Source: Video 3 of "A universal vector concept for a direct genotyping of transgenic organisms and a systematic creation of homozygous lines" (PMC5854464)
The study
The authors design a Cre-Lox transgene vector with two fluorescent eye markers, so that genotype can be read by eye colour, and use it in the red flour beetle Tribolium castaneum to make lines for live imaging.

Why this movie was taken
To record embryonic development in one such line, AGOC{ARP5'#O(LA)-mEmerald} #2, homozygous for the transgene with the mCherry eye marker. Its actin-related protein 5 promoter drives Lifeact-mEmerald, a fluorescent peptide tag that binds filamentous actin (shown in grey). Another subline, #1, has the same transgene at a different genomic position and was filmed separately. One living embryo is shown in four panels, left to right: 0° (ventral), 90° (lateral), 180° (dorsal), 270° (lateral). Light-sheet microscopy; each panel is a maximum Z projection with intensity adjustment (ZA). Eggs were collected for 1 h and kept 15 h at 25 °C, then prepared for about 1 h. One time point every 30 min, 0 to 120 h on the printed clock; playback five frames per second. Scale bar 100 µm.

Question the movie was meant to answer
Where and when is the fluorescent signal seen in this subline, and how does the embryo change over time?

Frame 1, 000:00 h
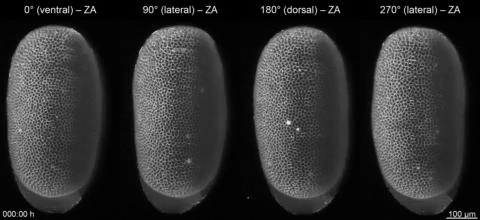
The embryo is at the blastoderm stage: a single sheet of cells, or nearly closed cell compartments, surrounds a central yolk mass. In *Tribolium*, nuclei first divide in a shared cytoplasm and move to the surface, where membrane grows in around each one. Most of this sheet then becomes the germ rudiment, which forms the embryo proper. The rest becomes the serosa, an extraembryonic cover that spreads over it, while the amnion arises from the rudiment's margin.

Lifeact-mEmerald binds filamentous actin, the cortical scaffold that shapes cells and, with myosin, powers folding and closure. The movie asks where and when this promoter, at this genomic position, supplies the reporter, and whether it can follow development over five days.

Actin now outlines a fine honeycomb of small units around dark interiors in all four views, so the reporter is already present throughout the blastoderm. Maternal supply may contribute. The units look similar in size, with no clear serosa–germ rudiment boundary, fold or segment, so gastrulation has not visibly begun. Whether the cells are sealed off from the yolk cannot be judged from the surface. The dim flank recurs in every rotated view, so it reflects uneven illumination rather than missing expression. At one pole, the embryo has drawn back from its envelope, leaving a cell-free space.

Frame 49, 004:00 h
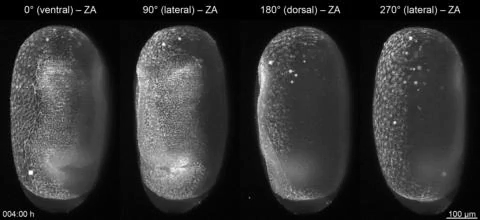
The embryo gastrulates in this interval: the uniform blastoderm splits into two tissues, and the germ rudiment condenses and folds while the serosa spreads. Little changes in the first hour. By 2 h, actin outlines a finer mesh across the future rudiment but coarser cells at the anterior and dorsal surface. In *Tribolium*, rudiment cells go through an extra division that serosa cells skip, which probably explains this difference.

The posterior pole indents at about 2 h and flattens obliquely by 3 h, as tissue there probably begins to fold inward. By 4 h, the pole is rounded again and a bright, actin-rich slit lies just in front of it, perhaps the advancing amniotic fold or its rim. The rudiment is now a dense, sharp-edged plate with broad anterior corners, probably the future head lobes. Flatter, larger serosa cells stretch around it. Actomyosin contraction probably helps drive the folding, but tissue overlap in the projection also brightens these regions.

The rudiment currently faces the 90° view more than the 0° "ventral" view.

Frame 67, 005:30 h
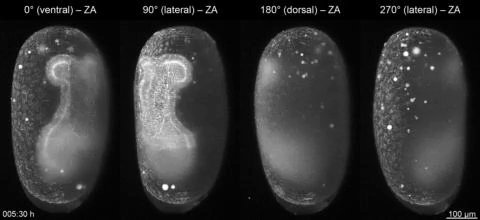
The germ rudiment is turning from a broad plate into a germband: two rounded head lobes, a narrower trunk and a wide posterior. Most narrowing occurs in the first half hour, and the lobes and waist then sharpen. Change this fast probably reflects cells rearranging, with the edges folding inward, rather than growth.

Actin-rich bands outline the head lobes and run along the trunk flanks. They probably mark the folding amnion–embryo margin, though tissue seen edge-on also looks bright. The posterior loses its cell mesh and becomes a diffuse glow behind a transverse border, consistent with it sinking into light-scattering yolk. This supports the earlier reading of the slit as posterior infolding.

At the posterior pole, sparse, flatter outlines replace the fine mesh as serosa takes over the surface. In *Tribolium*, serosa eventually closes over the embryo at a ventral window. Fine cell outlines remain sharp over the central trunk, and two lines converge just in front of the border by 5.5 h, perhaps the window's rim. Closure is not yet evident.

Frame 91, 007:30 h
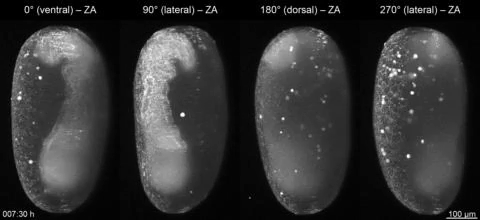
The serosa and amnion appear to be closing over the embryo's ventral face while the germband lengthens. At 6 h, actin-rich lines still flank a long patch of trunk and meet toward its posterior, supporting the earlier idea of a serosal window rim. By 7 h, they have shortened and angle inward behind the head, and by 7.5 h only a small loop and a line remain. Actomyosin contraction at the rim probably helps draw it shut, as known for *Tribolium*. Full closure is not yet proven.

The head lobes lose their crisp rims as the fold passes over them, then shift forward, mostly after 6.5 h, until they cap the anterior pole. The posterior glow also reaches slightly farther back, so the germband is extending at both ends, probably through cell intercalation with some growth.

By 7.5 h, the embryo also fills the space at the posterior pole. Tension in the serosa or pressure in the yolk may have changed as the window narrowed, but the cause is not visible.

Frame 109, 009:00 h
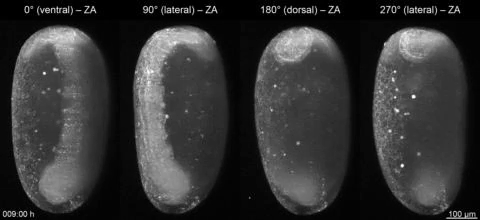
The germband is elongating and narrowing, carrying the head over the anterior pole onto the opposite surface. By 9 h, a rounded head lobe with an actin-rich rim has come into view there, where there was only a diffuse glow at 7.5 h. The posterior end shifts further toward its pole and curves around it. Cell intercalation probably drives most of this, as in other *Tribolium* work, with some growth from the posterior.

The trunk becomes a slim band. Its edge turns gently scalloped by 8.5–9 h, possibly the first sign of segments, though no clear boundaries cross it yet. Two actin-rich lines run lengthwise along it, sharpest at 8.5 h; they may mark the ventral midline, where mesoderm has folded in, or an overlying membrane edge.

The transverse posterior border fades after 8 h, and the small loop behind the head gives way to an irregular actin-rich patch. This fits a serosal window shrinking shut, but the projection cannot prove that it has sealed.

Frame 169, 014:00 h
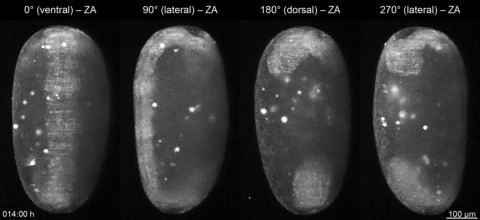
The germband keeps elongating, now mainly by pushing its tail around the posterior pole onto the dorsal yolk. The tail is a diffuse glow there until 11.5 h, then a squared-off band with visible cell texture that reaches farther forward by 14 h. Cell intercalation and addition of segments from the posterior growth zone, as known in *Tribolium*, probably drive this. The head lobes spread dorsally until about 11.5 h, separated by a notch, then hold position.

The germband also appears to turn about the egg's long axis, mostly by 10.5 h: its trunk becomes broad at 0° and edge-on at 90°, so its thinning at 90° is not all narrowing. From 11.5 h, bulges along the trunk edge strengthen the case for segmentation, with one prominent swelling behind the head. The fine transverse stripes may be light-sheet shadows.

The actin-rich patch behind the head disappears by 11.5 h, consistent with serosal closure. Large polygonal serosa cells stand out from 9.5 h and fade by 14 h, through reporter loss or weaker imaging.

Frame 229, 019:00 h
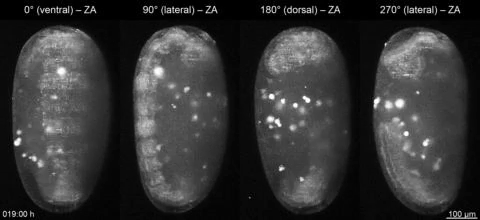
The germband is approaching full extension while its trunk becomes overtly segmented. At 90°, the earlier edge bulges sharpen into repeated blocks separated by grooves, first in the anterior trunk by about 17 h and nearer the posterior by 19 h. This confirms segmentation and fits the anterior-to-posterior order known in *Tribolium*, probably with actomyosin deepening the grooves. Limb buds may contribute to the bulges, but none can be resolved.

The tail advances along the yolk to about mid-egg, mostly before 17 h, as posterior segments are probably still being added. After that, it fades at 180° but stays long at 270°, so it has slid sideways rather than shortened. The lengthwise lines along it may be embryo and amnion seen edge-on.

The head lobes broaden, and the notch between them has largely filled by 19 h, through growth, a slight turn, or both. Bright bodies over or within the yolk change position between time points; they could be yolk cells or autofluorescent yolk material.

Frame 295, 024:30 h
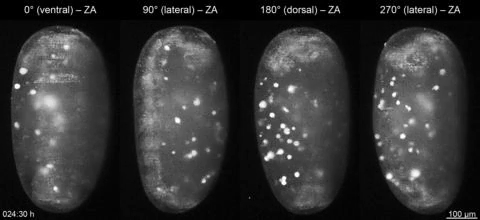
The germband stops lengthening and holds near full extension. At 270° the tail tip stays around mid-egg until about 21.5 h, then blurs, and by 24.5 h distinct tail tissue remains only toward the posterior pole. This could be the start of germband retraction, which follows full extension in *Tribolium*. However, no tip can be followed moving back, so sinking into the yolk or a weakening signal could explain it equally well.

The trunk's segmental blocks also soften from about 22.5 h at 90°. The segments probably have not been lost; limb outgrowth, widening flanks and poorer contrast could all hide the grooves. The head lobes stay in place, with less crisp edges.

The bright bodies become more numerous, especially over the dorsal yolk after 22.5 h, and are rearranged at every time point. Such movement suggests mobile yolk-associated cells or drifting, perhaps stirred, yolk material. Their identity remains open, so their brightness cannot be taken as promoter activity.

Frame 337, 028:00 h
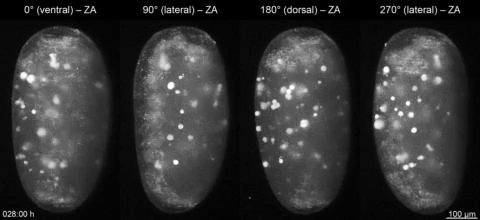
The germband stays extended, with no measurable retraction. From about 25.5 h, and more clearly by 26.5 h, actin-textured tail tissue runs along one flank at 270° from the posterior pole to about mid-egg. It is still there at 28 h, so its blurring by 24.5 h was probably loss of visibility, weakening that hint of early retraction. The head lobes also hold position. At 90°, square posterior segment blocks persist until about 26 h, then blend into mottled tissue, perhaps as limbs and flanks grow, though limbs remain unresolved.

The yolk is more active. Bright bodies thin out posteriorly by 26–26.5 h, then spread widely by 27.5 h. Some pairs and single bodies can be followed for an hour or more, so they drift slowly instead of being wholly rearranged each time. One sharpens from a diffuse patch at 26 h, probably by rising from deeper yolk. Slow yolk stirring or migrating yolk cells could both explain this.

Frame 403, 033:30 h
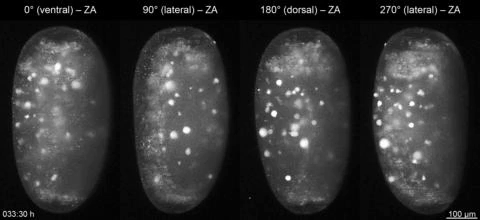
The germband stays extended, with at most a hint that it is starting to condense. By 33:30 h the head and posterior tissue sit slightly farther inside the poles at 0° and 90°. At 270° the head has become a compact block with a sharper rear border, while the tail flank is textured mainly near the posterior pole. Shortening before germband retraction would fit, as would slow rotation or head growth. No tail tip can be followed, so retraction is still unproven. Segment grooves and limbs also remain unresolved at 90°.

The bright bodies now look more settled than a constantly stirred yolk would allow. One over the dorsal yolk stays near mid-egg from 29 to 32:30 h, and a large one behind the head holds beside the trunk from 31:30 h, while neighbours shift, cluster or dim. Such uneven motion weakens uniform yolk flow as the explanation. Individually moving yolk cells, or local yolk movements around held material, fit better. Dimming probably reflects sinking, though signal loss is possible.

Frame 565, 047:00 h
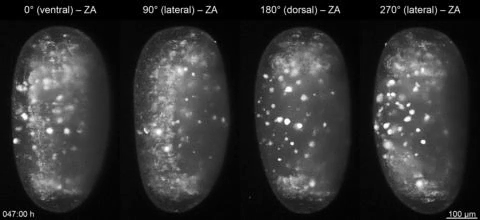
The embryo thickens its trunk, forms a pair of small actin-rich cups and probably starts pulling its tail back. From 34–36 h the cups appear side by side at one level near the ventral edge at 90°, somewhat behind mid-egg, and brighten into open rings by about 40 h. They hold their place in the trunk while nearby bright bodies come and go, so they belong to the embryo. Pairing at a single level suggests pleuropodia, glandular limbs of the first abdominal segment in many insects (PMC6966819), though segments cannot be counted here. The pair moves about 50 µm forward by 47 h.

From about 38 h, and most clearly after 42:30, actin-textured tissue at 90° becomes brighter and covers more of the flank, and a sharp-edged strip emerges lengthwise at 0°. Limb and flank growth probably contribute, perhaps with slight turning or more reporter; legs and segment grooves remain unresolved.

At 270°, the tail still reaches near mid-egg at 38–40 h. Its bright front then shifts roughly 45 µm toward the posterior pole between 43 and 47 h, which fits early germband retraction. Dorsal yolk still lies uncovered between head and tail, so dorsal closure has not visibly begun.

Bright bodies keep rearranging there, which settles neither their identity nor what moves them.

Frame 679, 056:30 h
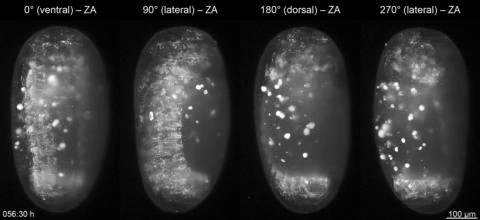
The germband is now clearly retracting: the tail, which had curled over the dorsal yolk, withdraws toward the posterior pole. At 270°, its front moves back fastest between 48 and 53 h, by about 70 µm, then slows. At 180°, a broad, squared-off tail end has formed by 53 h, and its front border sharpens and shifts slightly backward by 56:30. Meanwhile the presumed pleuropodia move about 55 µm forward along the trunk and stop by 55:30, as expected if the abdomen slides around the posterior pole onto the ventral side. Cell rearrangement and actomyosin contraction probably shorten the body, but neither can be followed here.

The near pleuropodium changes from an open cup to a thin rod at 50–52 h and then a bright oval, probably as it turns in the view and fills with actin. Its partner shows at the same level on the opposite side at 0°.

The trunk flank grows brighter and fuller at 90°, gaining a sharp dorsal edge around the yolk. Tissue thickening, muscle differentiation or stronger reporter supply could explain this; its transverse stripes may partly be light-sheet shadows. A small ring in the tail from 55 h could be the hindgut opening.

Bright bodies crowd the still uncovered dorsal yolk. Dorsal closure has not visibly begun.

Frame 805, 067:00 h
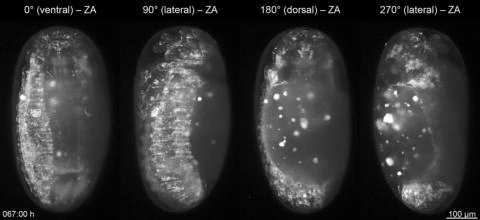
The embryo is finishing the slow part of germband retraction while its body wall becomes patterned. The tail edge backs a little further toward the posterior pole, mostly by about 61:30 h, then nearly holds, and its hooked end at 90° blends into a smoother curve. From about 60 h, and most sharply by 67 h, the trunk flank divides into repeated actin-rich blocks crossed by grooves. Forming body-wall muscle and epidermal furrows probably both contribute. The flank also reaches slightly farther over the yolk, whose dorsal surface remains uncovered; dorsal closure has not visibly begun.

By 63:30–67 h, a deeper gap separates head from trunk, and at 270° the head gains an actin-rich rear edge. Behind the head at 0°, short rows of blurred spots repeat across the ventral midline until about 65 h; they could be ganglia or mouthpart muscles forming.

The presumed pleuropodium in the near flank no longer shifts along the body while yolk bodies rearrange, consistent with trunk movement having ended. At 0° it looks ring-like, with a crescent at the same level on the dimmer opposite side, which keeps the paired-limb reading. Over the yolk, small bodies thin out while some larger ones appear, perhaps by clustering.

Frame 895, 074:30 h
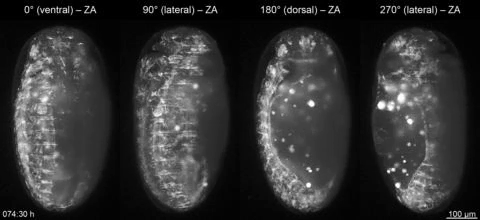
The embryo appears to break out of its extraembryonic membranes at 72:30–73 h, then begins closing its back. Change is slow until 72 h. At 72:30 the head is drawn back and flattened, leaving a dark gap beneath the outer envelope on its anterior ventral side. By 73 h the head fills the front again, the leg-bearing ventral trunk bulges outward, the dorsal outline is notched behind the head, and a thin arc crosses the yolk there. In *Tribolium*, amnion and serosa open under the head, and the contracting serosa peels both back to a dorsal-medial position, squeezing the body as they pass (PMC4786423). The sudden reshaping fits this, but the tear itself is not resolved.

The flanks start to advance afterwards. At 90°, trunk tissue spreads into the yolk bay and loses its sharp dorsal edge by 74:30; at 180° the flank thickens, and on the other side segmented tissue now links trunk and tail obliquely. The presumed pleuropodium shifts only slightly, so a small turn cannot easily explain gains on both flanks. Most dorsal yolk remains uncovered.

Bright bodies crowd behind the head by 74:30, perhaps pushed there by moving yolk. Discrete transverse actin strands now cross the segments, probably partly muscle, though light-sheet shadows may add stripes.

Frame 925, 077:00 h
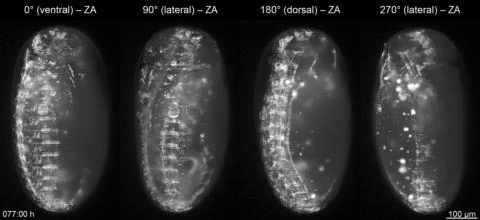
The embryo is closing its back: both flanks now advance over the dorsal yolk. At 180° the near flank roughly doubles in width, and its curved margin straightens and moves toward the midline steadily from 75 to 77 h. At 270° the other margin also straightens and shifts dorsally by a smaller amount. Because the two margins approach each other, a simple turn cannot explain both, although the presumed pleuropodium moves about 50 µm dorsally at 90°, so some turning may add to flank spreading. The actin-rich line along the near margin is probably the row of heart precursors, which carries actin cables beneath the *Tribolium* flank, while the epidermal edge itself has no comparable cable (PMC3828757). A broad yolk window remains open.

Crossed lengthwise and transverse strands now form a repeating grid in the near flank, and straight bundles appear behind the head by 76:30 h. Both are probably differentiating muscle. A hooked loop that sharpens in the posterior from 75:30 h could be hindgut.

Bright bodies remain clustered behind the head. They need not mark the serosa, which gathers over the middle of the back in this species (PMC3828757), and no folded membrane can be made out there.

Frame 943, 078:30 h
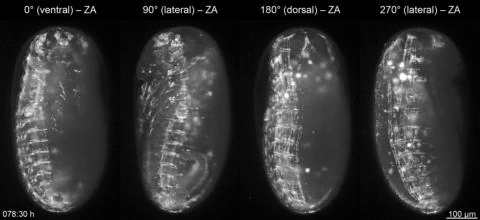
The embryo is close to closing its back: the two flanks have nearly met over the yolk. At 270°, the flank margin sweeps dorsally, fastest up to 78 h and then slowing. It reaches the anterior trunk, while the opposite flank appears along the far edge, leaving only a narrow dark strip between them. At 180° that flank also widens toward the midline while the head structures shift the other way, so rotation cannot explain the convergence. Spreading of the flank epidermis and pull from the contracting extraembryonic tissue could both contribute. Sealing is not yet visible.

The 270° flank now carries the muscle-like grid, with parallel lengthwise actin lines at its edge: dorsal muscles or heart precursors. At 90°, a fan of short oblique bundles spreads across the anterior trunk, probably leg muscles, and the presumed hindgut loop becomes clearer.

Bright bodies over the mid-dorsal yolk largely disappear as tissue advances, which fits covering. Those behind the head persist, probably in yolk not yet hidden by muscle. The serosa should by now be a compact dorsal organ over the middle of the back, but none can be resolved.

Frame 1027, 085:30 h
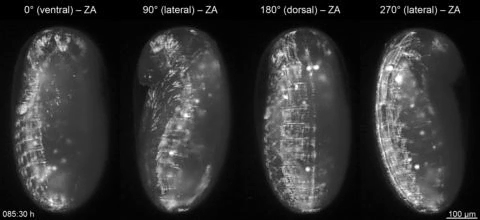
The embryo appears to finish closing its back, as muscle and probably heart tissue organise along the dorsal midline. At 270°, the dark strip between the flanks disappears by 80:30 h, and parallel lengthwise actin bundles then run along the dorsal edge. At 180°, gridded tissue spreads over the remaining yolk mainly by 83 h, then holds. The presumed pleuropodium moves only about 25 µm dorsally at 90°, mostly before 81 h, so turning is at most a small part of this, although no seam is resolved.

A lengthwise line with bright spots emerges at the advancing edge by 83 h and sharpens by 85:30. In insects, heart precursors align at the dorsal midline as the flanks meet, so this is probably the forming dorsal vessel; dorsal muscle attachments could also explain it.

Head bundles become crisper. Broken, comb-like strands from 82 h may mean that muscles twitch during the Z scan, but half-hour sampling cannot show it.

The presumed hindgut loop blurs, leaving a short dorsal segment. At the posterior pole, a dark-centred ring that is wide at 79–81 h narrows by 82–83 h and stays as a small bright ring at 85:30. It may be the end of the hindgut closing down, although tilting of the tail would look similar.

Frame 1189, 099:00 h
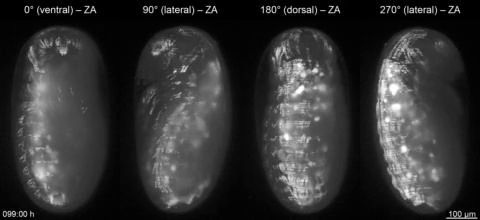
The larva makes its first abrupt change of posture and then settles into a nearly fixed layout. Between 86 and 87:30 h the whole body shifts: the trunk is displaced at 86:30 and partly returns by 87 h, the leg-muscle groups move apart on either side of the ventral midline at 0°, and the head tilts at 90°. Muscle contraction could do this, as could elastic settling after closure. Afterwards the views change less and less, and hardly at all from 96 to 99 h.

Actin contrast shifts from a continuous grid to discrete muscle-like bundles. The leg fan thins to a few strands, and by 94:30 h the ventral blocks at 0° become a row of small separate hooks. Epidermal actin may decline while muscle keeps its dense filaments; weaker reporter, cuticle or poorer imaging could contribute.

At 180°, the presumed heart line fades by 90 h, so its identity remains unproven. The trunk there becomes a ladder of broken stripes that recurs almost unchanged from one half hour to the next by 96–99 h, which fits fixed muscle striping or light-sheet shadows better than random twitching. The tail edge becomes notched.

Bright bodies increase under the dorsal wall from 90 h, probably in yolk now enclosed by midgut. The presumed pleuropodium fades by 94:30 h, through degeneration or signal loss.

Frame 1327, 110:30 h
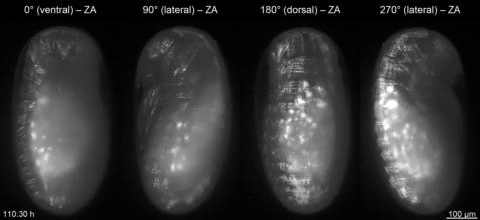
The embryo keeps its muscled larval layout, while the yolk, probably enclosed in the midgut, draws back from the head. At 180° and 270° the front of the bright-body mass stays just behind the head until about 101 h, then retreats steadily through 110:30 h, uncovering transverse muscle-like stripes in the anterior trunk. The head stays in place, so whole-body sliding is unlikely. Yolk consumption, midgut compaction or gut contractions pushing the contents backward could each explain this.

Bodies regroup around mid-trunk, while those farther back blur into a diffuse glow that spreads at 0° and 90°. This fits yolk material mixing or sinking deeper, and its brightness still cannot be read as promoter activity.

The lengthwise dorsal bundles at 270° blur after about 102:30 h and the back becomes more notched, probably from segmental folds deepening as body-wall muscles shorten. The ventral hooks and flank blocks dim, through lower reporter supply or cuticle and scattering. Hatching is not visible.

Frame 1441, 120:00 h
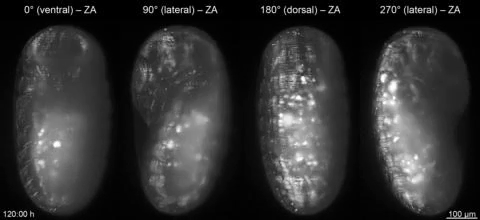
The larva probably begins moving within its egg coverings, with the main shift between 118:30 and 120 h. Until then its layout barely changes. By 120 h, head muscles are rearranged at 0° and 90°, the anterior ventral side bulges at 90°, ending in a step at mid-trunk, and the opposite view shows a deeper indentation. Coordinated muscle contraction, probably under nervous control, could do this. A rupturing vitelline membrane would also fit, but no tear or emergence is visible, so hatching remains unproven.

The yolk's retreat from the head has paused dorsally: its leading bright bodies roughly hold position until 119 h and then edge forward as the body shifts. From about 115 h, bodies farther back gather into transverse, segment-like rows, perhaps pressed between body-wall folds or lying in developing fat body, which weakens the view that all are enclosed in midgut. At 0°, the deep glow withdraws from the anterior trunk between 116 and 118 h, before the posture changes, which fits gut contents compacting or moving backward. By 120 h its front becomes sharper and lies slightly farther forward, so the body's movement does not drive it back.

Fine surface points spread from 118:30 h, possibly at bristles or muscle attachments.

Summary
Filamentous actin supports cell cortices, helps tissues fold and close, and later fills muscle, so Lifeact-mEmerald follows both shape change and differentiation. At 0 h the embryo is a uniform blastoderm. By 4 h it has split into a dense germ rudiment and a stretched serosa. The presumed serosal window narrows until about 7.5 h, and its remnant is gone by 11.5 h. The germband then elongates around both poles (14 h), and trunk segments become clear at 17–19 h. It stays long until the tail starts back at about 43 h; retraction is fastest at 48–53 h and nearly over by 61:30 h. Paired actin-rich cups, probably pleuropodia, form at 34–36 h and move forward until about 55 h. At 72:30–73 h the head and trunk reshape abruptly, probably as the extraembryonic membranes rupture. The flanks then advance over the yolk, and the back appears closed by about 85 h. Muscle-like bundles form a grid by 77 h and later become discrete strands. Posture jumps at 86–87:30 h, stays almost fixed, and shifts again at 118:30–120 h, probably through muscle contraction. Actomyosin and cell intercalation probably drive the earlier movements, as known from other insect work, but neither was measured here. No membrane tear or hatching was resolved.

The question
The movie answers clearly when development changes, and partly where the reporter is expressed. Signal is present at every time point. It outlines cells throughout the visible blastoderm (0 h), appears in both embryo and serosa (4–9.5 h), persists in head, trunk and tail (14 and 47 h), and becomes strongest in muscle-like bundles and body wall (77 h onward). Serosal outlines fade by 14 h, and fine trunk detail dims late. Intensity adjustment, uneven illumination and depth prevent these changes from being read as promoter activity, and Lifeact reports actin density as well as reporter supply. The companion recording of subline #1 shows strong paired ganglia along the whole ventral nerve cord, which this embryo lacks. The same transgene therefore gives a different pattern, as expected if genomic position affects expression. Autofluorescence cannot be judged without a non-transgenic control.

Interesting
1. Bright bodies over the yolk rearrange unevenly from about 14 h, then form segment-like rows after 115 h. They also occur in subline #1. Wandering yolk globules with weak reporter signal are known from another *Tribolium* line (PMC4786423), so yolk material is the leading explanation, with yolk cells or, late on, fat body still possible. That they move is fairly certain; their identity is not. Non-transgenic embryos, spectral imaging and a nuclear marker could separate these.

2. The posture jump at 86–87:30 h follows the presumed membrane rupture by about 14 h, and subline #1 shows a similar jump at a similar delay. It may be the first coordinated muscle contraction or a passive settling after closure. Comb-like strands from 82 h could mean twitching, but by 96–99 h the dorsal stripes repeat almost unchanged, which favours fixed striping or shadows. Confidence is low to moderate. Fast single-plane imaging, with and without blocking neural activity, would test this.

3. The paired cups appear at 34–36 h, shift about 100 µm forward while the tail retracts, then hold their level along the body and fade by 94:30 h. Similar pairs occur in subline #1. They are probably pleuropodia that later degenerate, with moderate confidence; segment and pleuropodial markers, plus a cell-death stain, could decide.

